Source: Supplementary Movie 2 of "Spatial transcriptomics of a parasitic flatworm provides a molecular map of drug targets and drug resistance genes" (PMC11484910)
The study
The authors map gene expression in cross sections of the adult common liver fluke, Fasciola hepatica, a parasitic flatworm, and use the map to choose candidate drug targets. They then test a small-molecule inhibitor of one candidate, the protein kinase PKCβ, on live worms in culture.

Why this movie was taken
It belongs to the inhibitor test. Adult flukes grown in rats and collected from the bile duct were kept in culture medium at 37 °C with ruboxistaurin, an inhibitor of human PKCβ. This worm had 50 µM for 72 h, with medium and drug renewed every 24 h. A companion movie shows a worm in the solvent DMSO. Worms were viewed under a stereo microscope at 10× and scored for motility from 3 (normal) to 0 (none). Single view, no fluorescent marker; colours are those of the worm and the lighting. The printed scale bar is 500 µm. Frame interval and clip duration are not given.

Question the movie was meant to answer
How much, if at all, does an adult fluke move after 72 h in 50 µM ruboxistaurin?

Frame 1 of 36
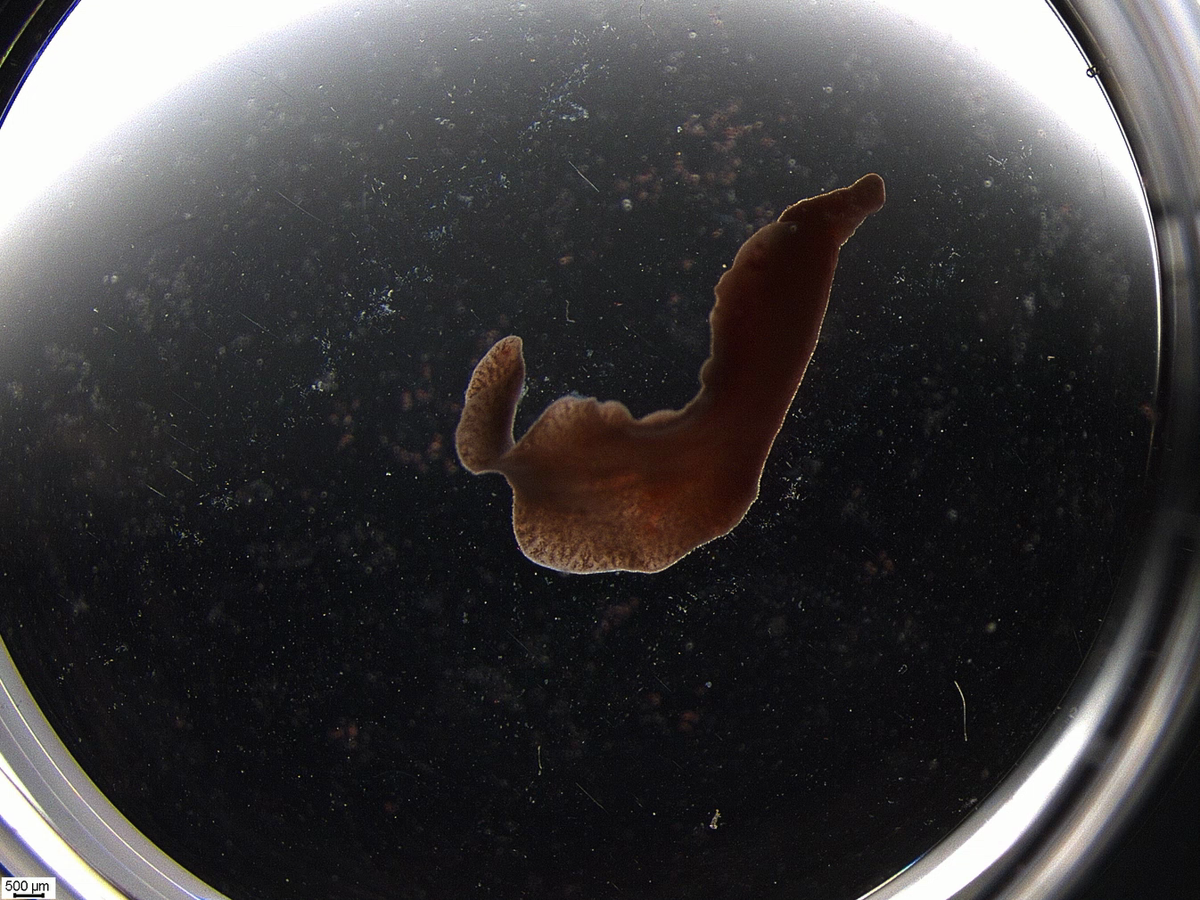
The animal is an adult liver fluke, a flattened worm with no skeleton that moves by muscle alone. Beneath its syncytial tegument lie circular, longitudinal and diagonal muscle layers, which work against the soft parenchyma to lengthen, shorten and bend the body. Paired cerebral ganglia and longitudinal nerve cords drive them; serotonin is considered the main excitatory transmitter in flatworms, and acetylcholine inhibits muscle in Fasciola (PMC6114109). The experiment asks whether this system still works after 72 h in ruboxistaurin, meant to block the fluke's PKCβ. That target has a plausible place here: in Fasciola, PKC transcripts occur in muscle and in muscle-associated cells beneath the tegument (PMC13400776), and blocking PKC alters movement in schistosomes (PMC4055629). Loss of motility could still follow from general toxicity or from off-target kinase inhibition, and tegument damage could be a result of PKC block or separate from it.

The fluke now lies strongly bent, with one end tapering to a blunt cone, probably the head, and the other end folded or twisted back beyond a narrow constriction. The speckling along the broad margin and in the folded part is probably vitelline follicles, and the dark core probably gut contents and dense internal tissue. The outline looks continuous, with no obvious rupture, although fine tegument damage would not show at this magnification. The curled, scalloped body could reflect active contraction, sustained contracture or passive settling; one still cannot separate these or show whether the worm is alive, so later posture changes matter.

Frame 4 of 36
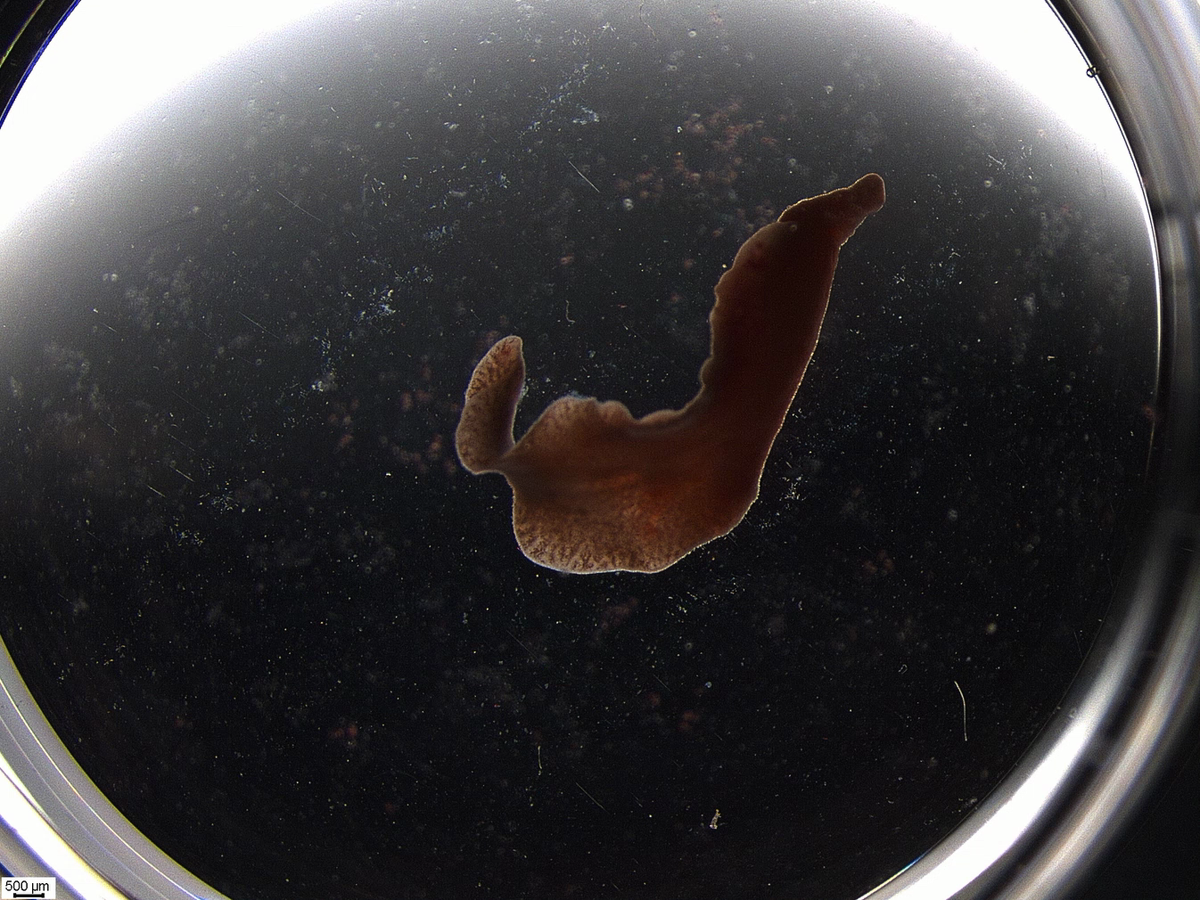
The fluke's body-wall muscle produces no visible movement over this interval. The conical end, the scalloped margin, the narrow constriction and the folded-back part all hold the same shape and position, with no bending, lengthening or travelling contraction. Some fine particles in the medium shift slightly while the worm stays put, so time is passing and the stillness is not just a repeated image. That drift needs no push from the worm, since convection or settling would be enough.

The unchanged bend shows that the posture is being held, but not how: the muscle could be in sustained contracture, or it could be slack, with the parenchyma and tegument keeping a shape set earlier. Without a known frame interval, this could also be a pause between slow contractions, so it does not yet show paralysis or death, or that PKCβ inhibition is the cause.

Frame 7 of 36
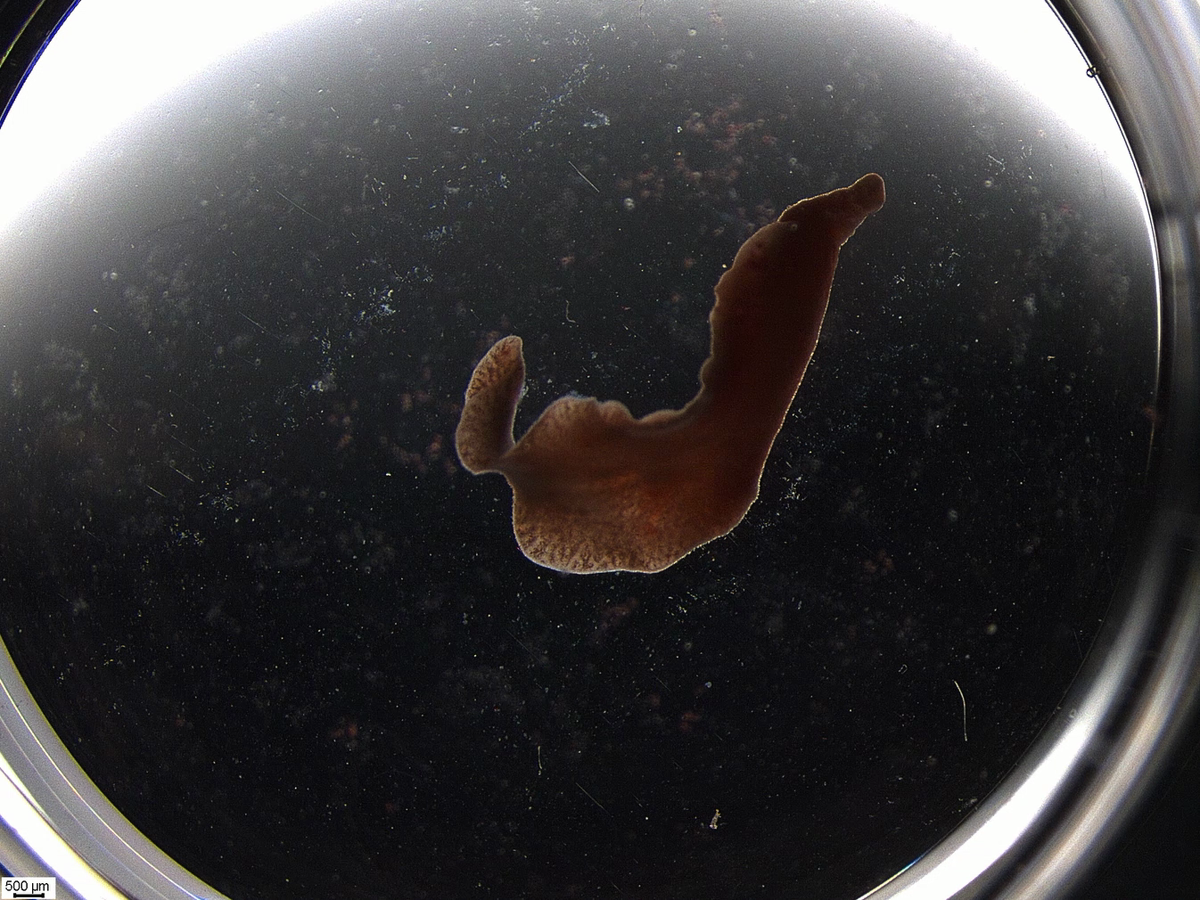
The fluke again shows no visible muscle activity: the conical end, the scalloped margin and the folded-back part keep their outlines and positions, and the dark contents of the body do not shift. The thin folded-back flap should be among the easiest parts for weak muscle to move, yet it stays still, as does the narrow constriction at its base. Neither local twitching nor whole-body bending is therefore evident at this magnification.

Loose clumps in the medium away from the worm continue to drift slightly, with no matching movement of its body, so slow fluid flow still explains them better than stirring by the fluke. The longer stillness makes a brief pause somewhat less likely and fits a very low motility score. It still does not separate contracture from flaccid paralysis or death, and tells us nothing new about whether PKCβ is the target responsible.

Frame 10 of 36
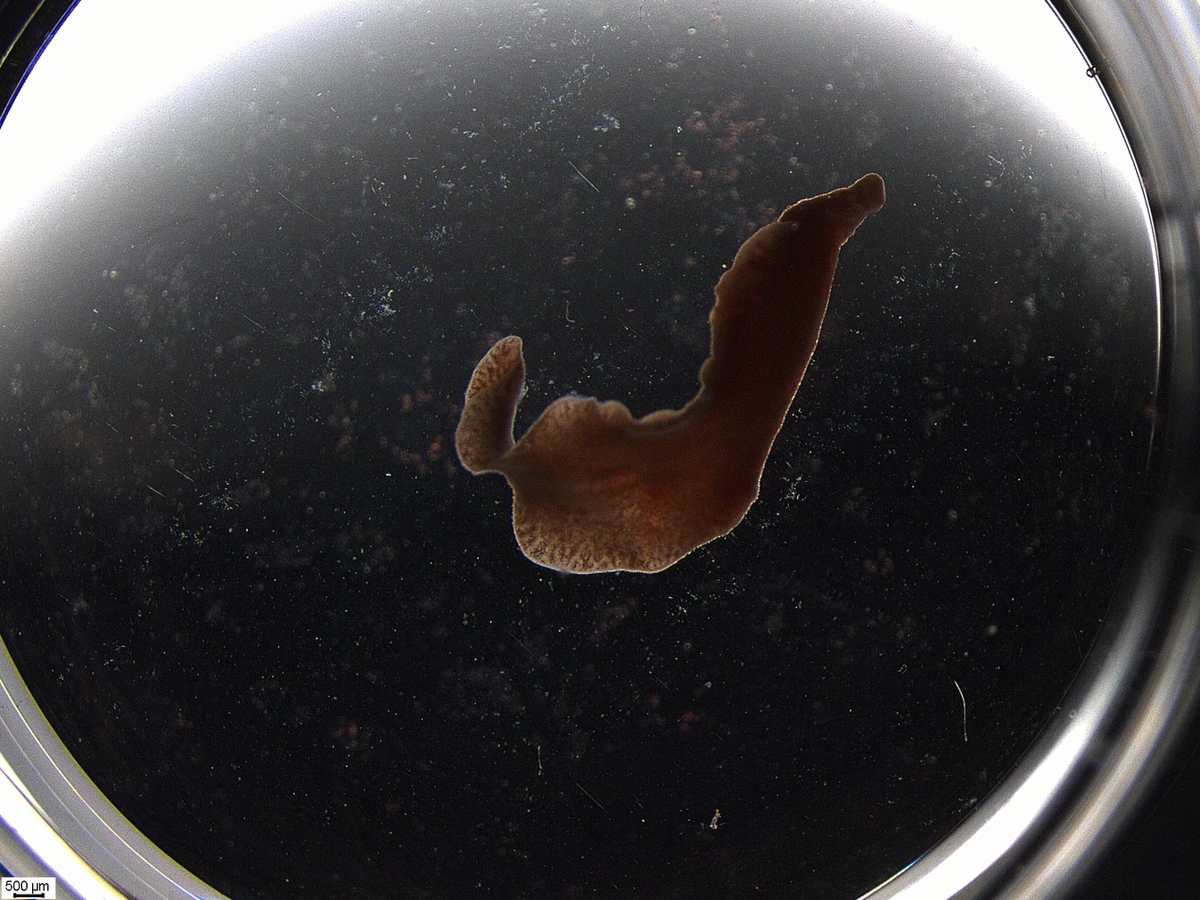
The fluke remains motionless, with no sign that its nerves are driving the body-wall muscle. The blunt cone, if it is the head as it seems, is the most telling part: it carries the oral sucker and lies closest to the cerebral ganglia, and in active flukes it usually extends, retracts and probes. Here it neither lengthens nor swings, and the scalloped margin and folded-back part also keep their outlines.

A loose clump out on the concave side of the bend keeps drifting, and fine particles close to the body creep smoothly too, so the stillness belongs to the worm and not to the recording. Such weak flow does not test whether the body is stiff or slack. The failure could lie in the nerves, in the contractile machinery of the muscle or in its energy supply, and the worm could still be alive with movements too small or too infrequent to see here.

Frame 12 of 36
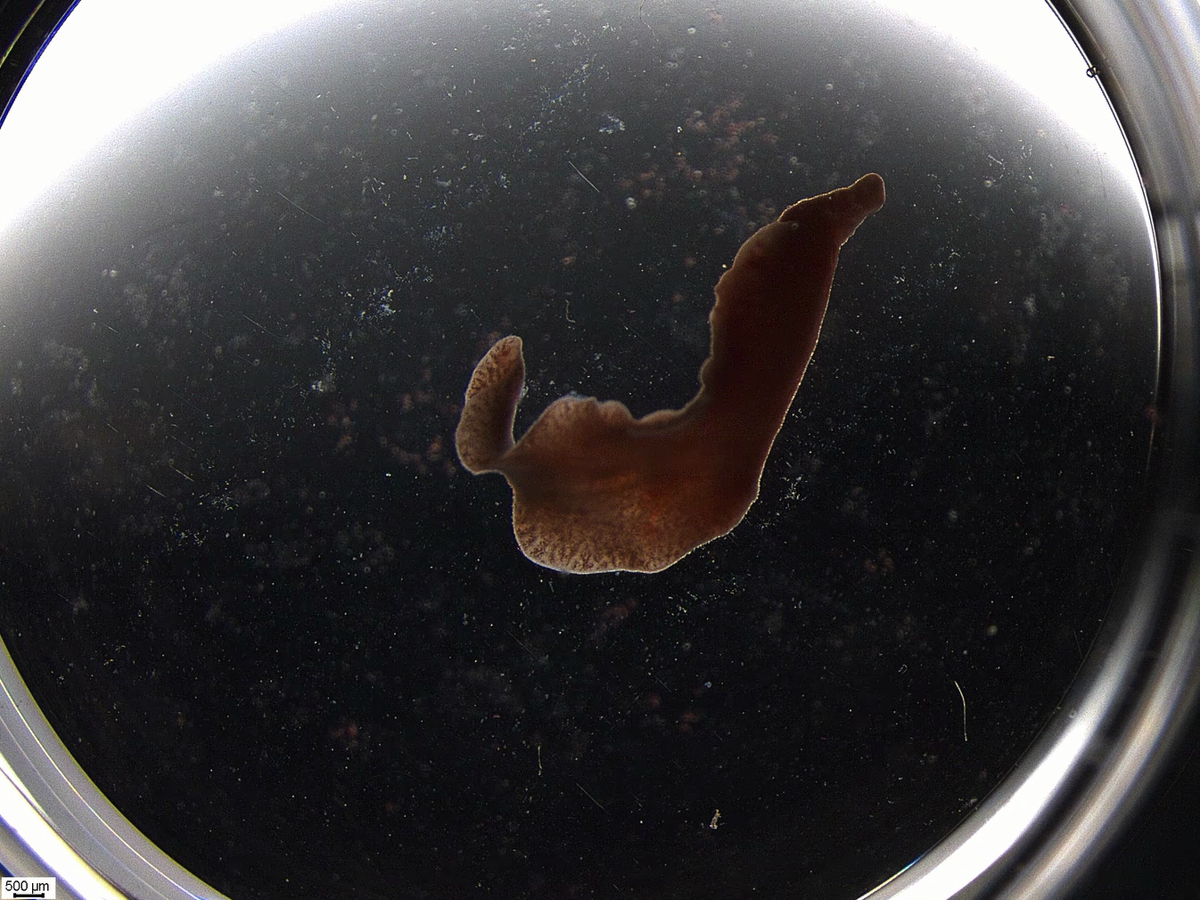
The fluke's body-wall muscle still produces no detectable movement. The scallops along the inner margin of the bend stay in the same places, with the same depth. A travelling contraction would shift or flatten them, so they are a fixed shape and not a slow wave of muscle activity caught between frames. The head-end cone and the folded-back part are equally unchanged, with no brief twitch that recovers within the interval. Only loose clumps in the medium creep slightly, as before.

This lengthens the immobile period and continues to fit a motility score at or near 0, although the real time covered is unknown. Locally shortened muscle in contracture could hold such scallops, but so could slack tissue that has settled into folds, so the cause of the stillness and whether the worm is alive remain open.

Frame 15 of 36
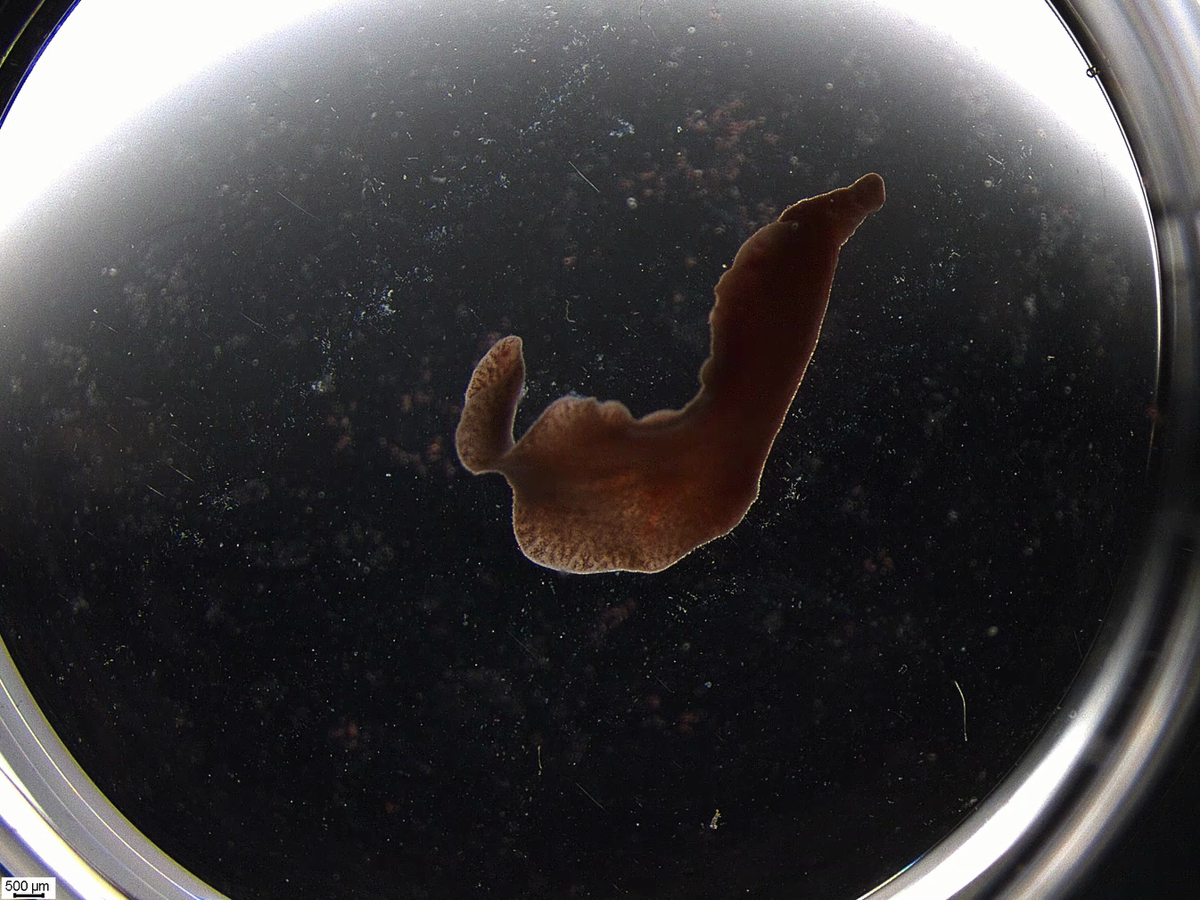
The fluke's muscle remains inactive as far as this view can show, and the tissue inside the outline is as still as the edge. The speckling, probably vitelline follicles, keeps the same pattern along the broad margin and in the folded-back part. Local muscle shortening would be expected to crowd or spread these marks even without moving the outline, so small contractions within the flat body wall also look unlikely here. The dark core shows no redistribution that would suggest gut peristalsis, although the dense tissue could hide it.

Only loose clumps in the medium keep creeping past the stationary worm. This still fits a motility score at or near 0, but does not tell us whether the fluke is alive or whether nerve, muscle or energy supply has failed.

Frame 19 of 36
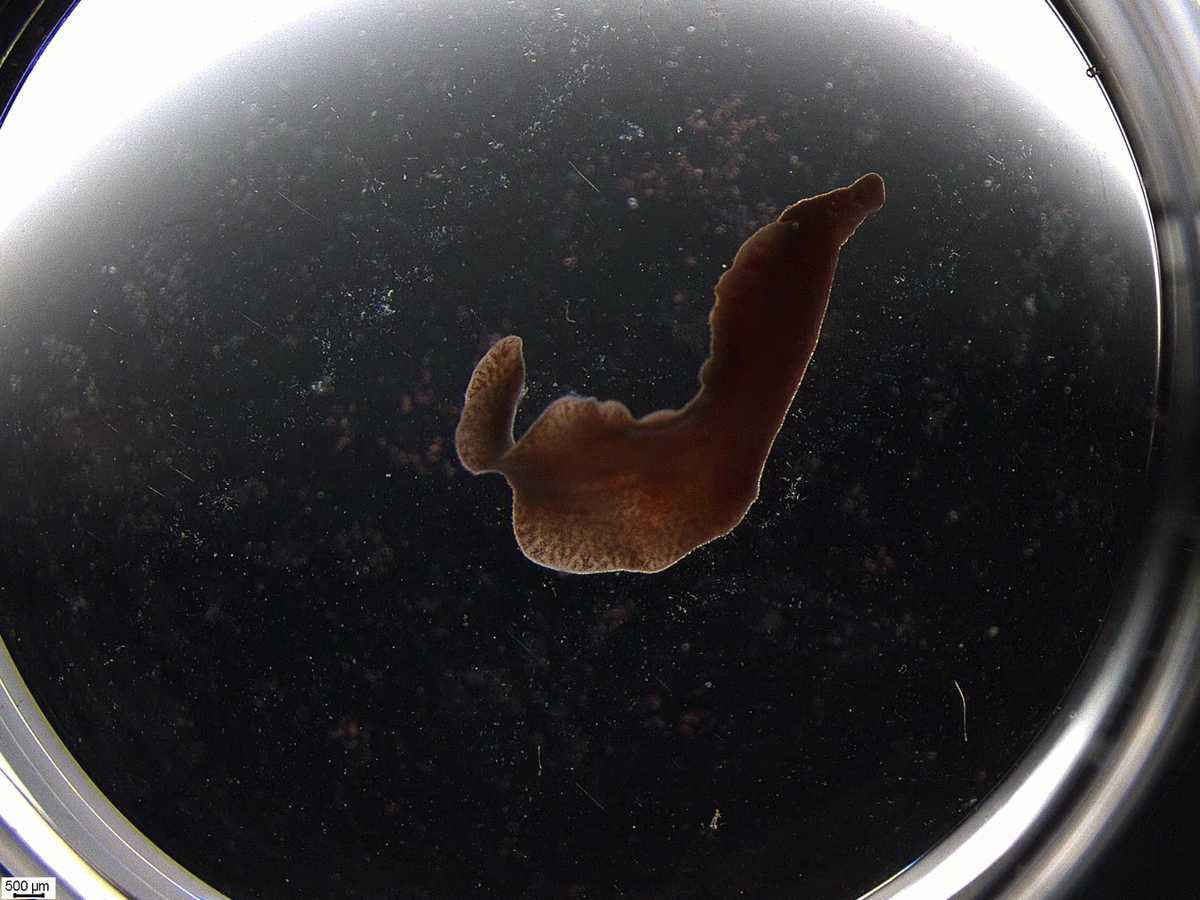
The fluke's body-wall muscle still does nothing visible, and the record has now passed its midpoint without one detectable contraction. The head-end cone, the scallops, the constriction and the speckled folded-back part all keep their places. No plume of material appears at the head end either. Flukes have a blind-ended gut and empty it through the mouth by muscular effort, so this interval gives no sign of regurgitation, although an active worm need not regurgitate in so short a time.

A loose clump in the medium well away from the worm drifts about 0.2 mm further and changes shape, while fine particles within the bend creep only a small fraction of that. Movement that is slowest beside the body and faster out in the dish points to weak flow in the medium and not to stirring by the fluke. The evidence for a motility score at or near 0 grows only by duration; whether the worm is alive, and whether PKCβ inhibition is the cause, remain open.

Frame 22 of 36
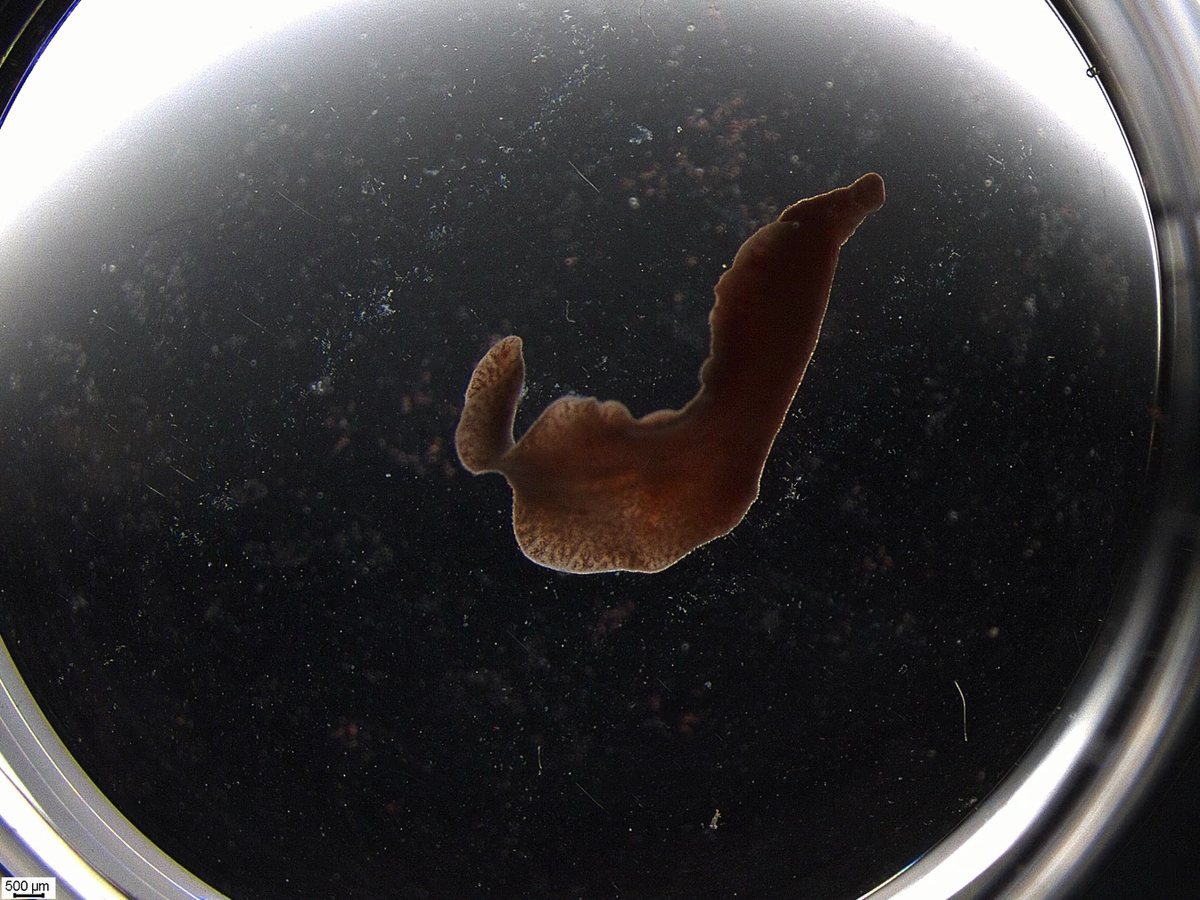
The fluke's neuromuscular system again gives no visible output: the head-end cone, the scalloped margin and the folded-back part stay in place, and the speckling, probably vitelline follicles, keeps its spacing. Nothing twitches and then recovers within the interval either. The loose clump out in the medium turns and creeps a little further, and fine particles near the inner margin slide smoothly past the worm by a smaller amount, so weak flow remains a sufficient explanation.

Adult flukes in culture also use muscle to push eggs from the uterus out through the genital pore near the front of the body. No new particles appear beside that region, but egg release is intermittent, and an opening on the hidden surface would be missed, so this is only weak evidence. The interval extends the immobility consistent with a score at or near 0, without showing whether the worm is dead or paralysed.

